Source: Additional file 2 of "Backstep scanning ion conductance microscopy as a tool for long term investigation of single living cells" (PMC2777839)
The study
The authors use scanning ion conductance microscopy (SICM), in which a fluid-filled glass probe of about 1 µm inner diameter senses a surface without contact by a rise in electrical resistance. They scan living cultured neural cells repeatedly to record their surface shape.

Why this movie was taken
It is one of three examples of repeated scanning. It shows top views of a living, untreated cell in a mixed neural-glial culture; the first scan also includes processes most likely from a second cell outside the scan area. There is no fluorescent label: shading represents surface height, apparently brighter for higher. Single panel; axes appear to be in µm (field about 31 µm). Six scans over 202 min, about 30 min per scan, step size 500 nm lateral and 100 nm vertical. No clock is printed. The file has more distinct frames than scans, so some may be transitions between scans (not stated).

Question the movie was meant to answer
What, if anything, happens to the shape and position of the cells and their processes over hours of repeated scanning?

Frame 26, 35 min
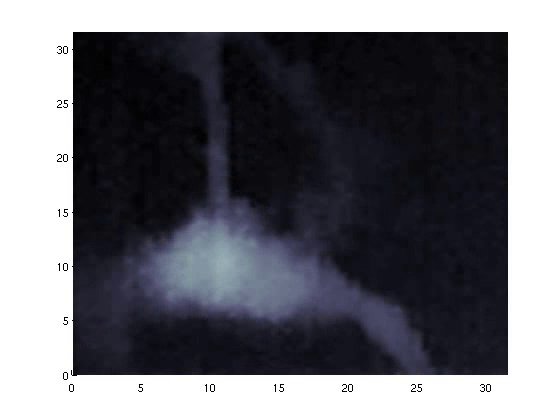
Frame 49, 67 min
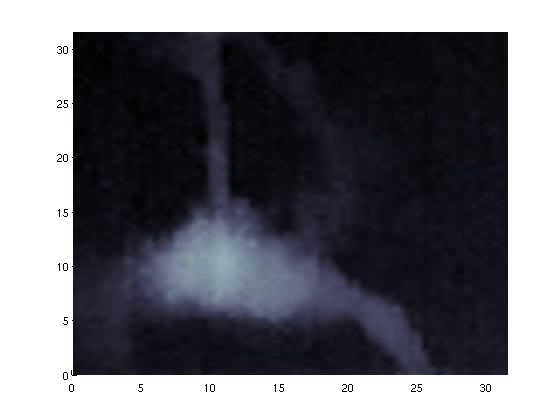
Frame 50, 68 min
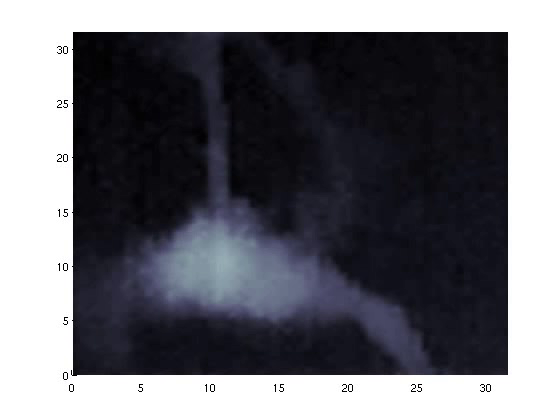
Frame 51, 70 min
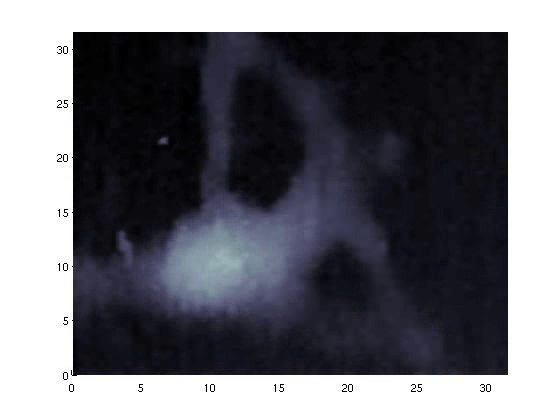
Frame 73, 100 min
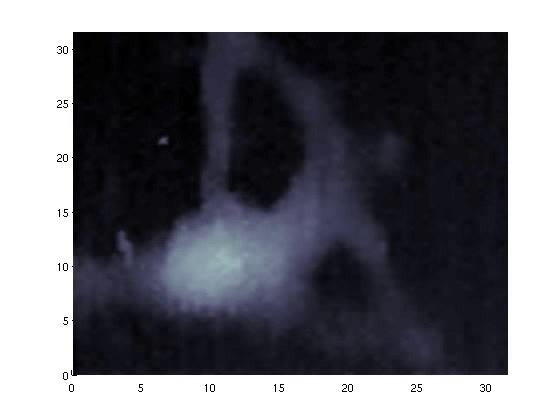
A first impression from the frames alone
Processes that left the soma separately end as branches of one shared trunk. Seen: in maps 1-2 the thin and stout processes leave separate sides of the soma. By map 3 the strand on the stout process's old course starts from the arm, not the soma. In maps 4-5 the thin process's far part joins the arm while its own limb to the soma thins. By map 6 the soma carries one thick trunk that branches toward the field edge and, faintly, along the old stout course; the low extension on the opposite side stays separate. The far ends move less than the bases, so this is a change of topology and not only of soma position. Inference: process bases slid or were handed over onto the arm while distal attachments held. Established: sensory neurons become pseudounipolar when two processes come to share a stem; the geometry is similar, but cell type is unknown and this took only hours. Alternatives: one process withdrew and a new branch grew, or the arm is a second cell that the others merely touch.

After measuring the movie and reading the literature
Two neighbouring cells join and their processes merge
In one recording, a cultured brain cell meets a forked process that probably belongs to a neighbour, its old main process shrinks, its body moves toward the contact, and the gap between the fork's two arms closes to leave one stalk; the source paper already describes most of this as contact between two cells.

Two tests went against the finding or left it open. The lower strand's link to the new trunk exceeds background in maps 3 and 4 but not in maps 5 and 6, so the claimed final branch is not established. Cell ownership, on which the interpretation depends, cannot be tested without a label. Everything rests on one event in six maps.

What is there. In the third map the soma, a thin upper process and an arm enclose a dark loop of about 51 um2. It shrinks to 18, then 3, and is gone in the last map; its upper end descends 5 um and its lower end rises 4 um. The two limbs approach from 7 um apart to one ridge. The stout process that left the soma directly collapses: its old route falls to background by map 4, and in map 3 both this route and one through the arm are present. The soma core moves about 6 um.

What is not there. The arm is not wholly new: a faint strand lies along its far course in both earlier maps. The thin process's far end moved more than its base in the first interval. Its foot stays on the soma in the three maps that show the loop. Nothing shows a base sliding onto the arm.

Explanation. The authors' two-cell reading fits best. A neighbour sends down a fork; the observed cell extends onto one branch, loses its old process and moves toward the contact as the fork's root comes into view (Fig. 3). They also leave open whether the lower strand is new or the old process. What I add is small: the loop closes from both ends, and a remnant of the upper limb persists at 161 min, when the text says it had vanished.

How the loop closes is untested. Shaft zippering is known from olfactory axons and worm neurites, and the arm does move onto a nearly fixed limb. But the limbs' summed cross-section halves between maps 3 and 4, against simple side-by-side joining, and both limbs thin alike at that level, against withdrawal of one alone. Grey values are uncalibrated, so this is weak either way.

The likeness to sensory neurons becoming pseudounipolar is not supported. Of two other movies, neither shows a shared trunk; one has an author-reported side-process merger, the other is no test.

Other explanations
1. Bases of one cell's own processes slid or were handed over (first reader): about 8%. For: in maps 3-4 the strand is joined through the arm. Against: pre-existing strand; thin foot stays on the soma in 3 of 3 maps; old foot and arm-borne strand coexist in map 3; the thin process's far end moved more than its base.
2. Lower strand alone: new growth or a neighbour's process (about 55%), remnant of the old main process (about 35%), other (10%). For a remnant: its position near y=3 changes little (x=23.1, 23.1, 25.1, 24.8, 25.6 in maps 1-5; the map 5 value is a weak peak) and map 3 keeps a low bridge to the soma. For new: much lower than the old process and joined to the arm. The authors leave both open.
3. Loop closure: shaft zippering about 40%; thinning and withdrawal of the upper limb about 40%; shortening of the loop as soma and root are pulled together about 20%. For zippering: the arm moves onto a nearly fixed thin limb. Against: cross-section not conserved. For withdrawal: the thin limb's peak at y=21-23 falls from 53-57 to 49 to 37-39 grey. Against: the arm thins equally at y=25 in map 4.
4. Scan artefact, probe push or drift: about 5%. The top-edge ridge in map 6 may be partly an edge effect, but parts move in different directions.

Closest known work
Nearest: PMC2777839 (opened), same data: contact, shared root, loss of the upper process, shrinkage of the old main process and its ambiguity with the new one. Left over: only the measured loop closure and the small timing correction.
PMC5478281 (opened, passages): axon shafts from mouse olfactory explants zipper, vertices moving at 0.3-2 um/min. Similar shape; here the upper junction moved about 5 um over two intervals (about 0.07 um/min averaged), slower and undersampled, cell type unknown, mechanism untested.
PMC8843091 (opened, passages): retrograde shaft zippering in the C. elegans embryo; labelled, in vivo.
PMC11790904 (opened, passages): leading-process extension triggers somal translocation; no process merging.
PMC4699001 (not opened; abstract): earlier report of axon zippering.
Searches on pseudounipolar change and on processes moving to a common stem gave no direct match.

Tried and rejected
Registration of dim areas failed for maps 1-3. A fixed-threshold 'connected to strand' flag gave no connection in maps 4-6; the weakest-link route with a null passes in maps 3-4 only. Cross-section conservation did not hold. Dark-gap tracking in the neurite movie was inconclusive. Pseudounipolar analogy rejected: the arm's far strand pre-exists and the opposite extension stays separate. Not possible here: cell ownership (needs a label), minute-scale mechanism, calibrated heights.

